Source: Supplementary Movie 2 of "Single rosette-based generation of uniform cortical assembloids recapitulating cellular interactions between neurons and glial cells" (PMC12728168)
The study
The authors build three-dimensional cortical tissue from human pluripotent stem cells in steps. Single rosettes are cut from early forebrain organoids (day 32), coated with a Matrigel layer containing reelin-expressing neurons (day 35), then microinjected in the outer cortical layer with separately differentiated astrocytes and microglia (day 50) and cultured for a further 30 days. They then examine the structure, cell types and activity of the tissue.

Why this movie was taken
It is part of the description of the microglia placed in the assembloids. Live confocal microscopy; green is EGFP, carried by the microglia. Other cell types are not labelled in this view. Single panel, no drug or injury treatment mentioned. Printed scale bar 100 µm. No clock is printed, and the frame interval, total duration, assembloid age at filming and stem cell line are not stated for this movie.

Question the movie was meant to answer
How do the EGFP-labelled microglia behave over time inside the assembloid, in position and in shape?

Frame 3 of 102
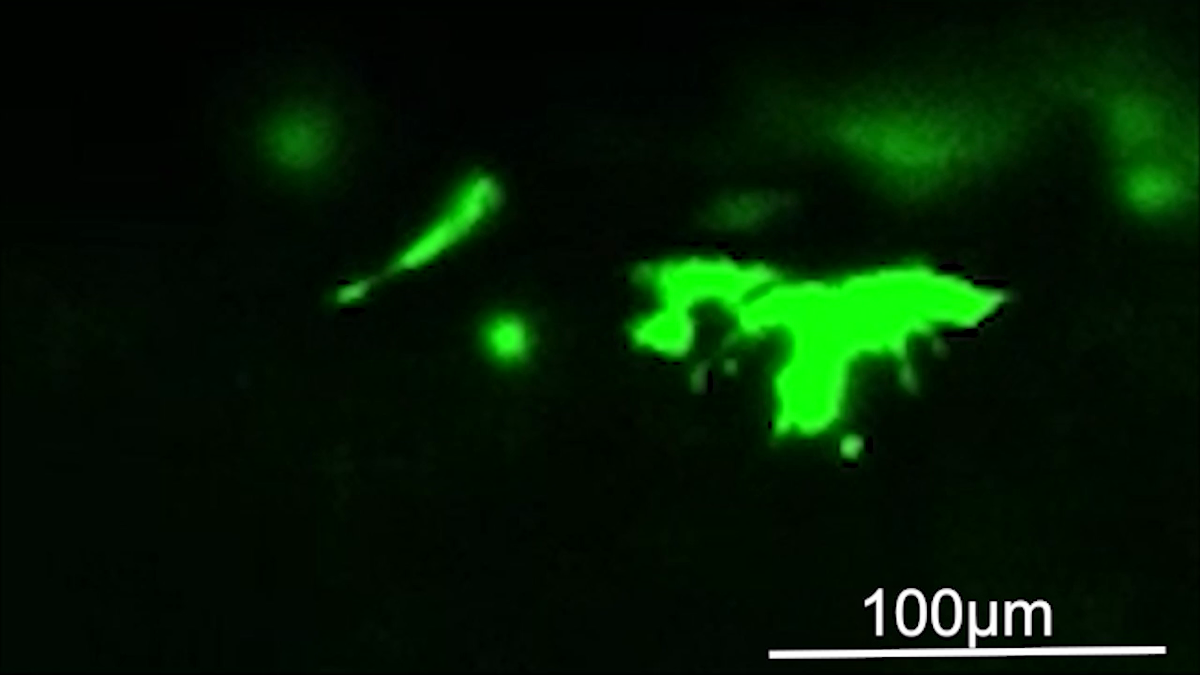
Microglia are the brain's resident macrophages: in vivo they arise outside the neural lineage, in the yolk sac, which is why they were made separately here and injected into the outer cortical layer. In living brain they survey by extending and retracting actin-driven processes, usually with a fairly stationary soma, while immature or activated microglia are rounder and more migratory. Cytoplasm-filling EGFP reports cell shape and position here; the surrounding neurons, progenitors and astrocytes are present but unlabelled, so any contact with them must be inferred. The movie asks whether these cells have settled, patrol or remodel.

At the start the microglia are in mixed states. One is stretched and polarised, about 50 µm long, with a broad end and a thin tether ending in a small bulb, a shape typical of a crawling cell, though its direction is not yet known. A compact round profile about 12 µm wide lies nearby, either a rounded microglia or a process cut in cross-section. The largest labelled mass spans nearly 100 µm, with thick lobes and short protrusions; a narrow cleft suggests at least two cells pressed together, but saturated EGFP hides internal borders. Small separate spots beside it could be process tips, or fragments. Blurred cells lie at other depths.

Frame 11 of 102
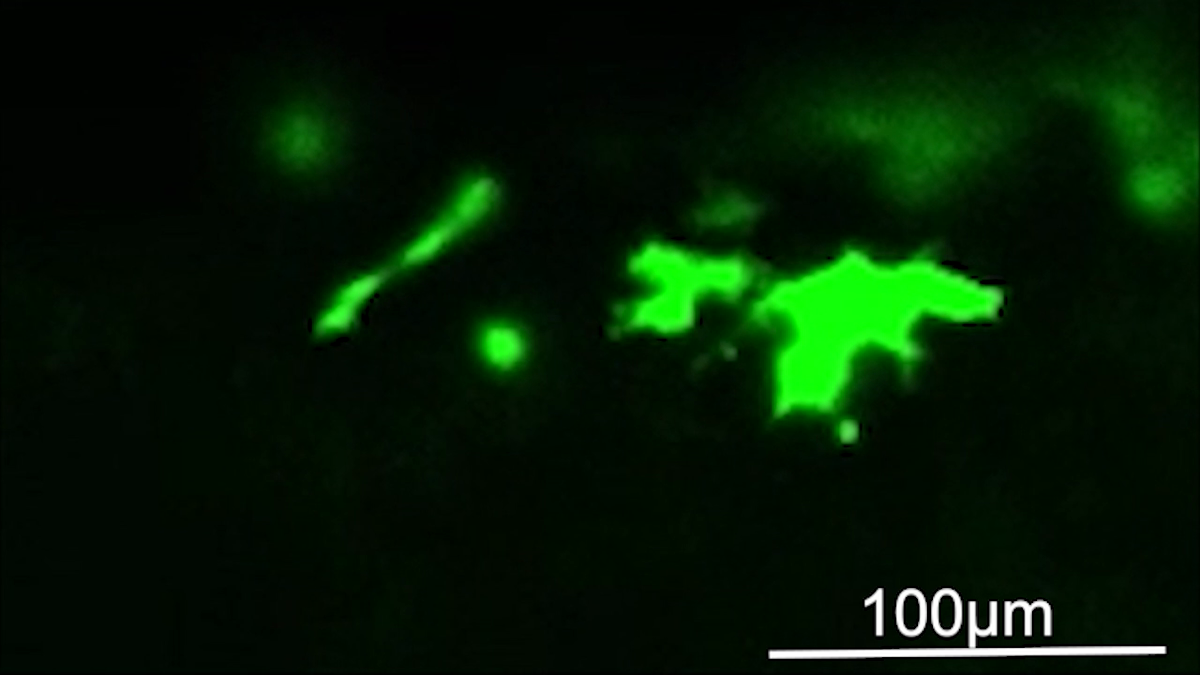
The microglia are remodelling their shape more than relocating. The stretched cell is pushing its thin end forward, away from the large labelled mass: that tip has advanced roughly 10 µm and swollen, while the formerly broad end has thinned without moving. Cytoplasm has probably flowed through the narrow neck into the new front, driven by actin assembly there and myosin contraction behind. This is only the extension half of a migration step; if the rear stays put, it is process extension instead.

In the large mass, the cleft has opened into a gap as the smaller part drew in its overlapping arm, which strengthens the two-cell reading, though a faint or out-of-plane link could remain. The larger cell raised a small bud that broadened into a peak, while its thick lower lobe shortened by a few micrometres. The separate spot below followed the lobe, suggesting a tethered process tip rather than loose debris. The compact round profile barely changed.

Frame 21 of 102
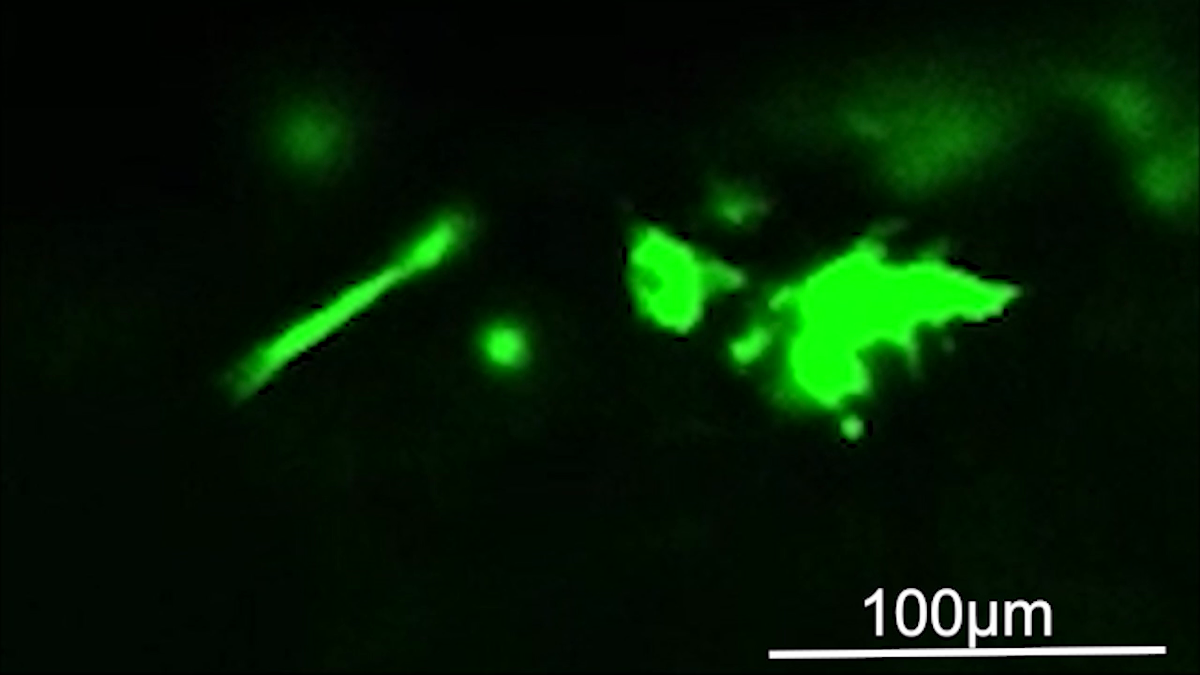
The stretched microglia is now migrating: its front has advanced about 25 µm away from the other cells and its rear has followed by roughly 10 µm, settling the earlier doubt in favour of a migration step. Because the front outpaced the rear, the cell has lengthened to about 75 µm, and cytoplasm has filled its narrow neck. It is probably squeezing along a narrow path between unlabelled cells.

The smaller neighbour has pulled itself into a compact body, reducing its broad arm to a short taper. Its side notch has closed to a dark pocket, perhaps folded arms, a vacuole or an engulfment cup; no cargo is visible.

The larger cell stays in place but reworks its edge. Its lower lobe rounds, its far tip sharpens, and a small bright projection appears in the gap, now seemingly separate though possibly joined out of plane. The spot below barely moved as the lobe changed, weakening the tethered-tip reading. The compact round profile remains quiet.

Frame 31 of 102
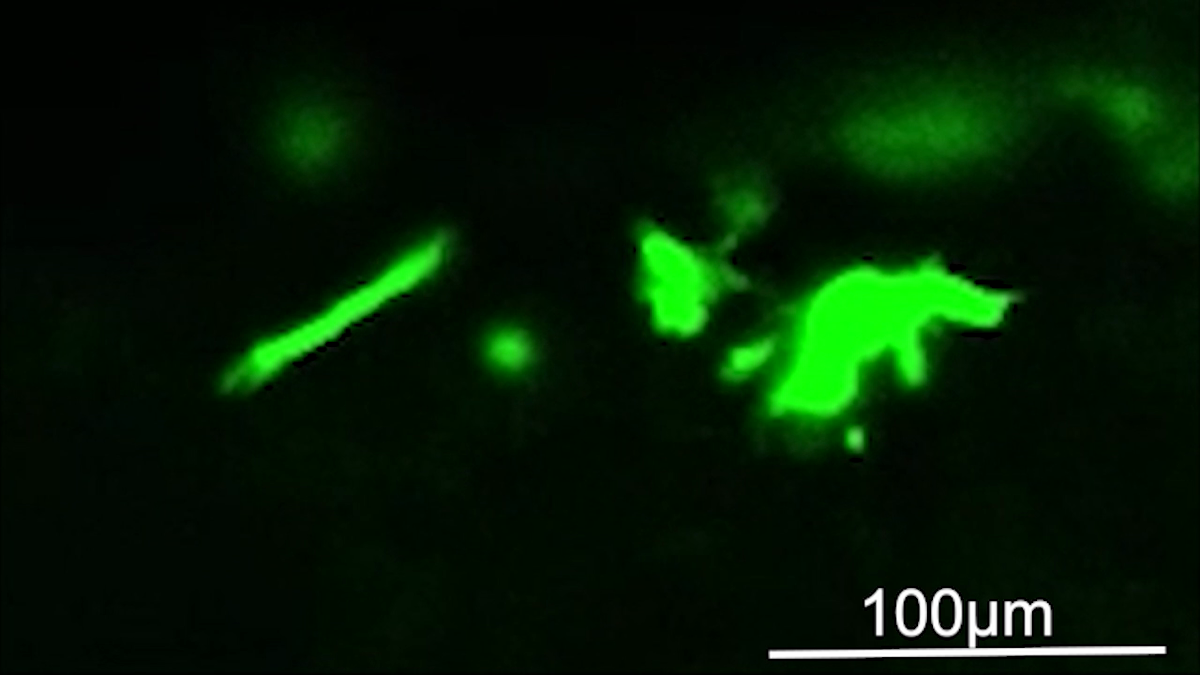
The stretched microglia has entered the retraction half of its step: the rear has drawn in about 6 µm while the front has almost stalled, shortening the cell to roughly 70 µm and evening out its width. Myosin contraction probably pulled the rear in against a front still gripping its path.

The larger cell is shifting its cytoplasm rather than travelling. Its upper edge sinks and loses fine spikes while the lower lobe spreads into a broad, flat-ended foot, filling a zone that was previously dim, by spreading or by rising into focus. Late in the interval, a small spur thickens into a finger about 15 µm long. Selective actin assembly could drive both extensions. The separate spot shifts about 3 µm ahead of the foot, so a push or a hidden tether remains possible.

The smaller neighbour's pocket opens outward early and flattens, favouring folded arms or an open cup over a sealed vacuole. Its taper thins and forks faintly toward a blurred cell; contact is unproven.

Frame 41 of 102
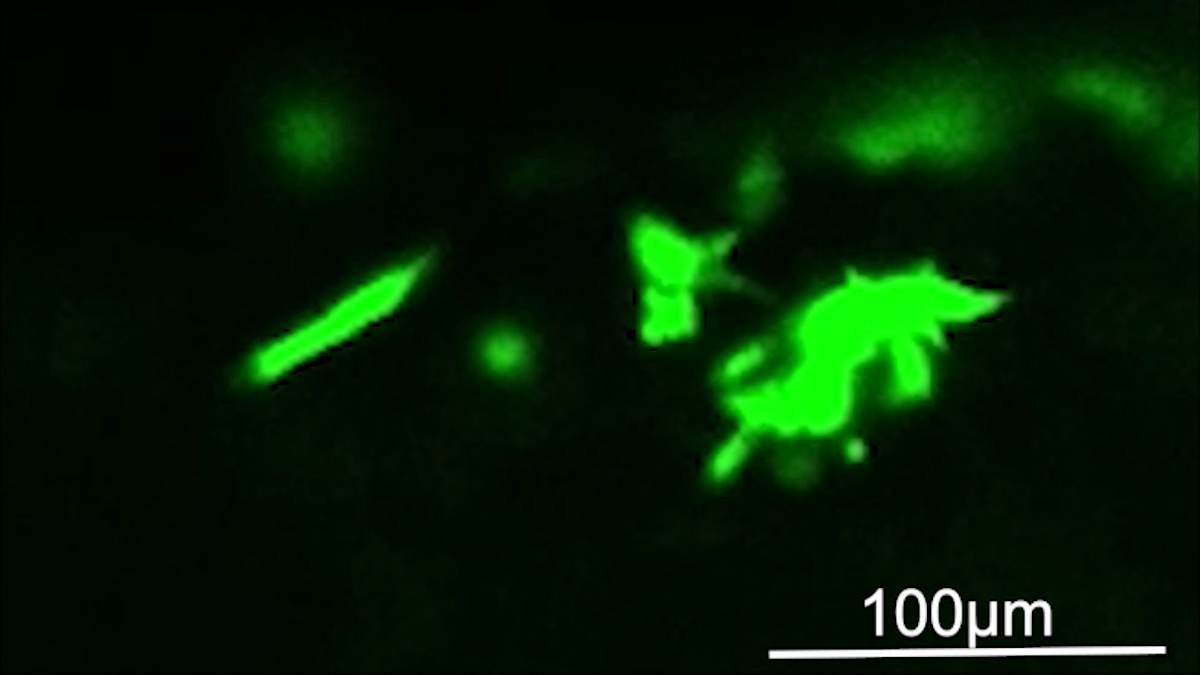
The large labelled mass is extending on a second side while its main body stays put. Its lower foot appears to advance about 10 µm toward the smaller neighbour with a ragged edge, as its upper shoulder thins, so cytoplasm may still be flowing down into the foot. Below the foot, a dim patch brightens, lengthens and joins that ragged edge by a narrow neck. Edge and patch could therefore belong to another microglia overlapping the foot and rising into focus; the large cell's own process filling would look similar. A faint round profile about 11 µm wide also comes up beneath the foot, probably another labelled part at a different depth. The finger thins, then thickens into a blunt arm; the detached spot again shifts about 3 µm.

The stretched cell has shortened to about 60 µm and thickened. Its rear keeps drawing in, but its front has also withdrawn by about 6 µm after briefly flaring, so the front's grip was weaker than I suggested, and migration has paused.

The smaller neighbour pinches into two lobes, a waist or fold rather than evidence of division. Its upper strand seems to reach the blurred body, then shortens and separates, suggesting transient contact or its own process leaving focus.

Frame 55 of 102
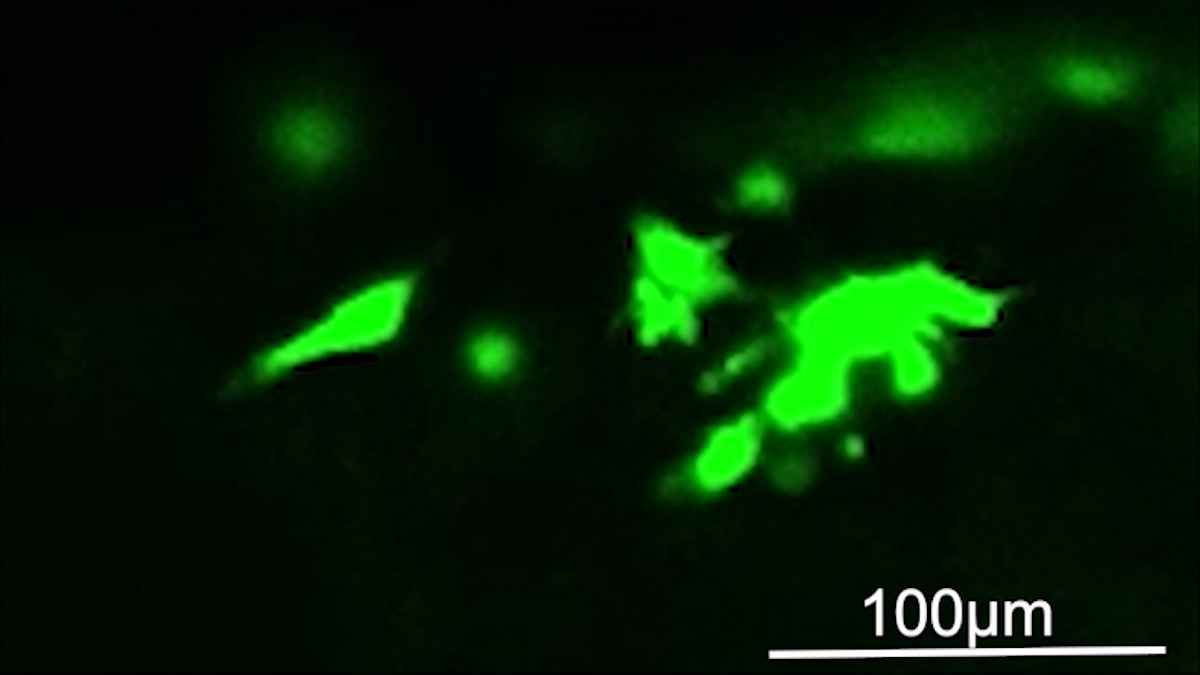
The cell group is separating and drawing in long reaches. The patch joined to the larger microglia's foot splits off early, taking the foot's ragged edge with it. It stretches to about 30 µm, then gathers into a compact body roughly 20 µm long with a faint trailing or probing tail. A second microglia that had overlapped or touched the foot now fits best, although pinched-off cytoplasm or a hidden link is possible. The larger cell's remaining foot rounds and its finger becomes clubbed, while the detached spot stays still, arguing against a tether.

The stretched cell gathers its cytoplasm at the rear, leaving a wispy leading process that reaches a few micrometres farther. This resembles its posture before the first step, so it may be probing before advancing again; a polarity reversal is also possible.

The smaller neighbour briefly reaches toward the blurred body again and, on a second strand, toward the larger cell, then withdraws both: probably short-lived sampling, with contact unproven.

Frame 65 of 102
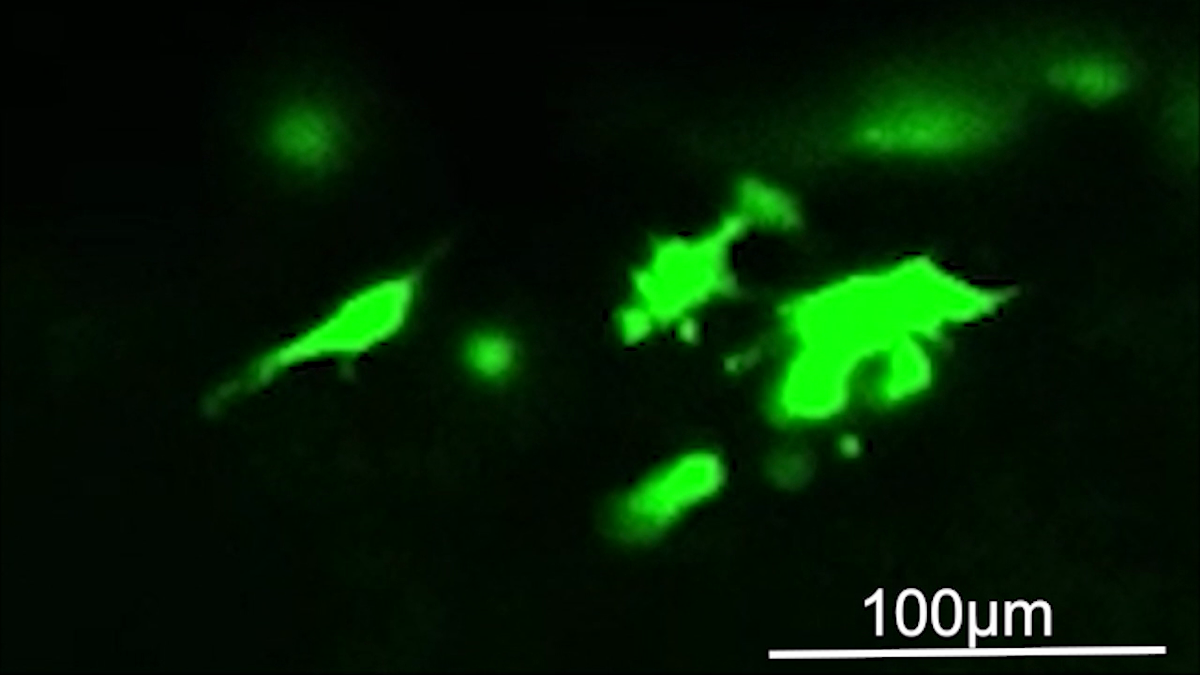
The separated body now crawls away from the larger microglia, making a second cell the stronger reading, although a motile pinched-off fragment is not excluded. Its faint tail lengthens, fills into a second lobe joined by a waist, then the rear draws in and the waist widens. Front and rear both advance, by about 15 µm. Actin-driven extension followed by myosin contraction would explain this order.

The smaller neighbour merges its two lobes, withdraws its upper corner and forms a thick stalk to the blurred body, which had already become angular. The link lasts to the end of the interval, but the blurred body was visible long before it. Contact with a separate cell's process therefore fits at least as well as a fan-ended process of the neighbour's own, partly out of focus.

The stretched cell extends its wispy front about 6 µm and shows a finer rear thread, while its soma stays put: probing rather than another step. The larger cell remains anchored as its foot shortens slightly and its far arm tapers. The beaded strand between it and the smaller neighbour shrinks to small spots, consistent with retraction or loss of focus.

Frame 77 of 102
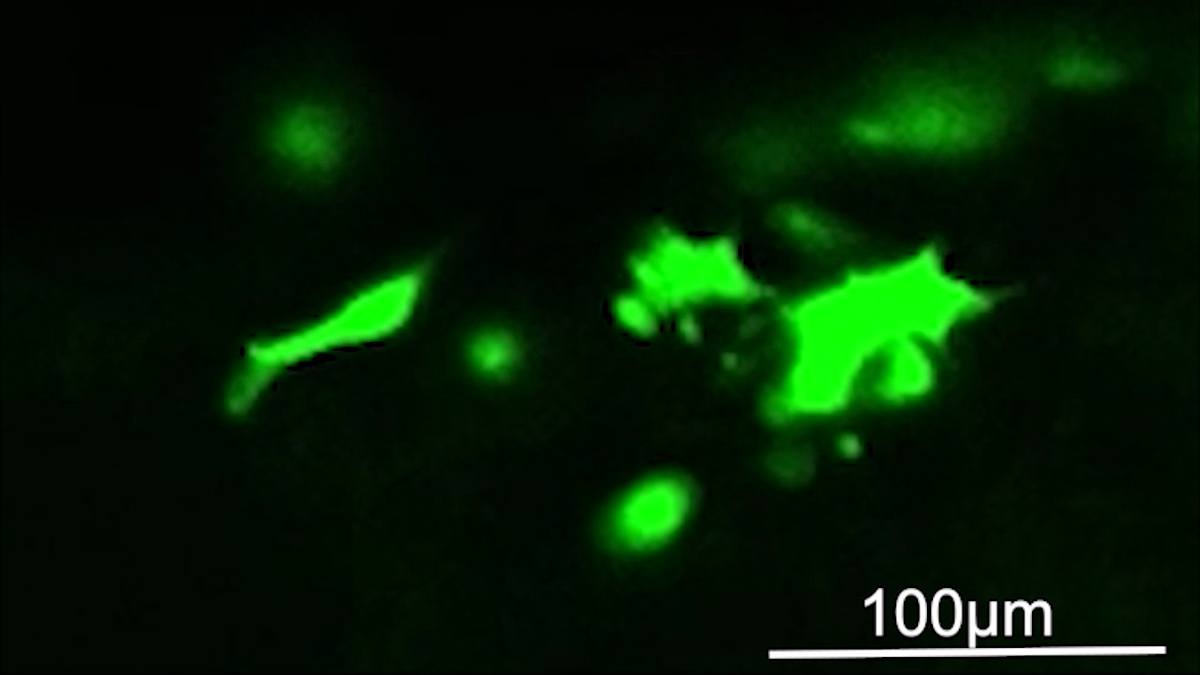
The separated body is finishing its step: its rear draws in by about 10 µm while its front gains only 3–4 µm, so it rounds from about 35 to 28 µm long. Myosin contraction probably dominates now, though tilting or moving in depth could add to the rounding.

The smaller neighbour loses its stalk to the blurred body early, then broadens and sends a pointed process almost to the larger cell; contact is unproven. The blurred body persists without the stalk, then thins and shifts about 10 µm the other way, so a separate cell's process now fits better, although a hidden link is possible.

The stretched cell withdraws its wispy tip by about 6 µm, but cytoplasm fills the process behind it, leaving a thicker, bent front. The rear holds, so this is redirected probing or preparation for another step. The larger cell stays anchored, sharpening its upper peak, shortening its far arm and squaring its foot.

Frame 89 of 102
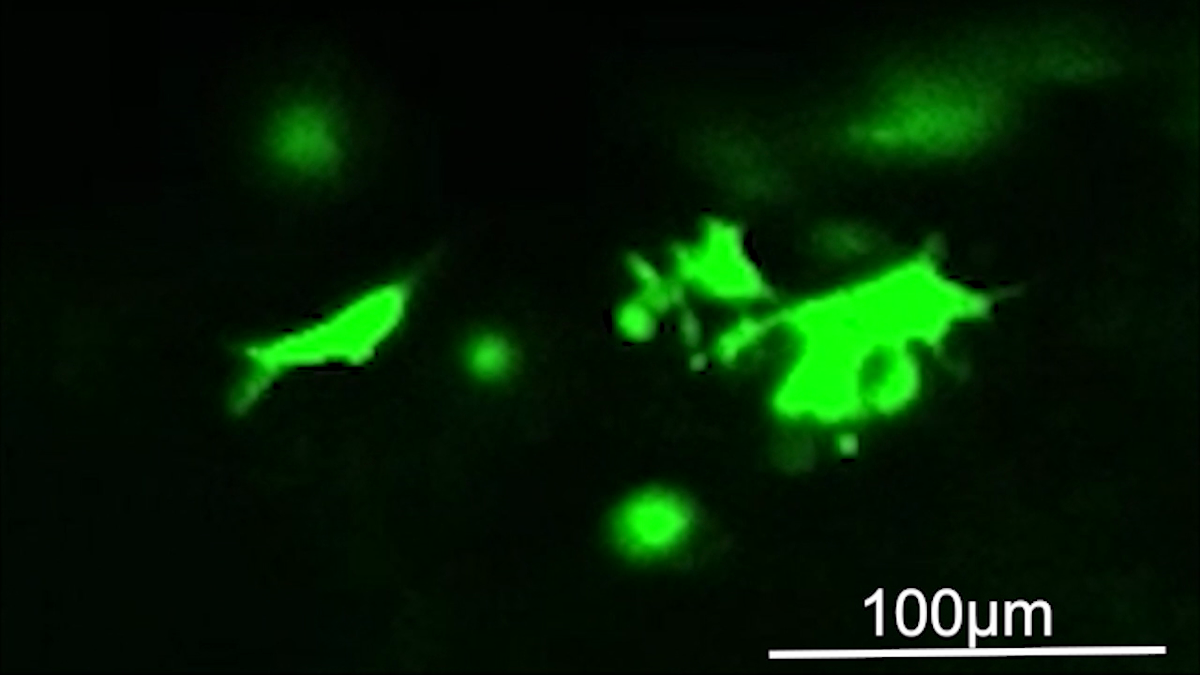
The larger microglia is now reaching toward its smaller neighbour while its body stays anchored. Faint spots in the gap join its near shoulder through a thin link, then fill into a knobbly process about 20 µm long. Local actin assembly followed by cytoplasmic inflow would explain this, though a process rising into focus could contribute. Its foot broadens and the clubbed finger curls against it, nearly encircling a dim pocket about 8 µm wide. This could be a phagocytic cup or an arm wrapped around an unlabelled cell, but no uptake is visible.

The smaller neighbour contracts its broad side toward its body, leaving thin, branched strands to a persistent bulb, probably retraction fibres or fine processes. Its pointed process remains close to the larger cell.

The stretched cell's rear draws in about 5 µm and its middle thickens while its front holds, favouring preparation for another step over reversal. The separated body rounds to roughly 22 µm with little net travel, so its migration has paused.

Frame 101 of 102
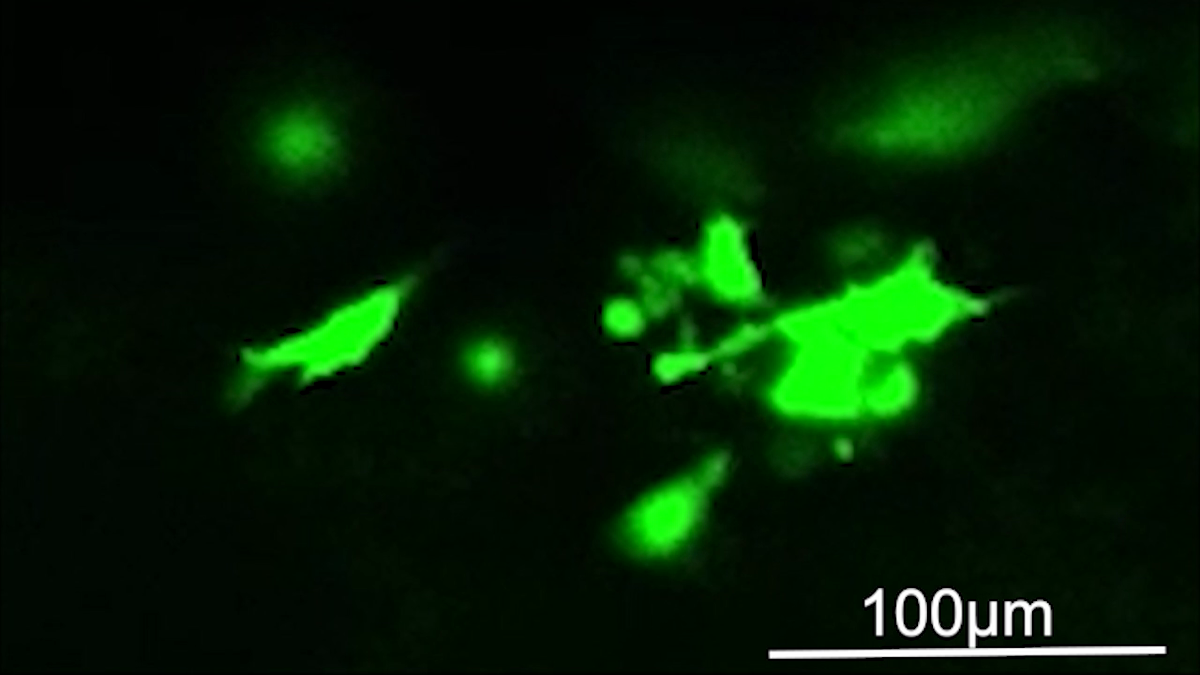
The separated body, round and paused for most of the interval, repolarises late: it sends a tapered process about 15 µm long back toward the larger microglia, opposite to its earlier crawl. Its soma barely moves, so this is probing or the start of a reversal, probably led by new actin assembly on that side.

The larger microglia, still anchored, lengthens its process to about 30 µm and ends it in a club. A spot beyond its tip brightened and spread before joining it, so cytoplasm may have filled a thin link, or the process met the neighbour's strand. The curled finger swells and presses its free end against the foot, while its base thins and the pocket reopens toward the outside on that side. The pocket does not shrink, which argues against a sealed phagosome and favours an arm bending around a gap or an unlabelled cell. A short dark seam, 6–8 µm long, appears inside the body; it could be a fold or part of a hidden border, but it does not divide the cell.

The smaller neighbour narrows to a cone while its strands become a lacy, looped network, more like active fine processes than passive retraction fibres. The stretched cell shifts cytoplasm forward, but its front dims and takes no new step.

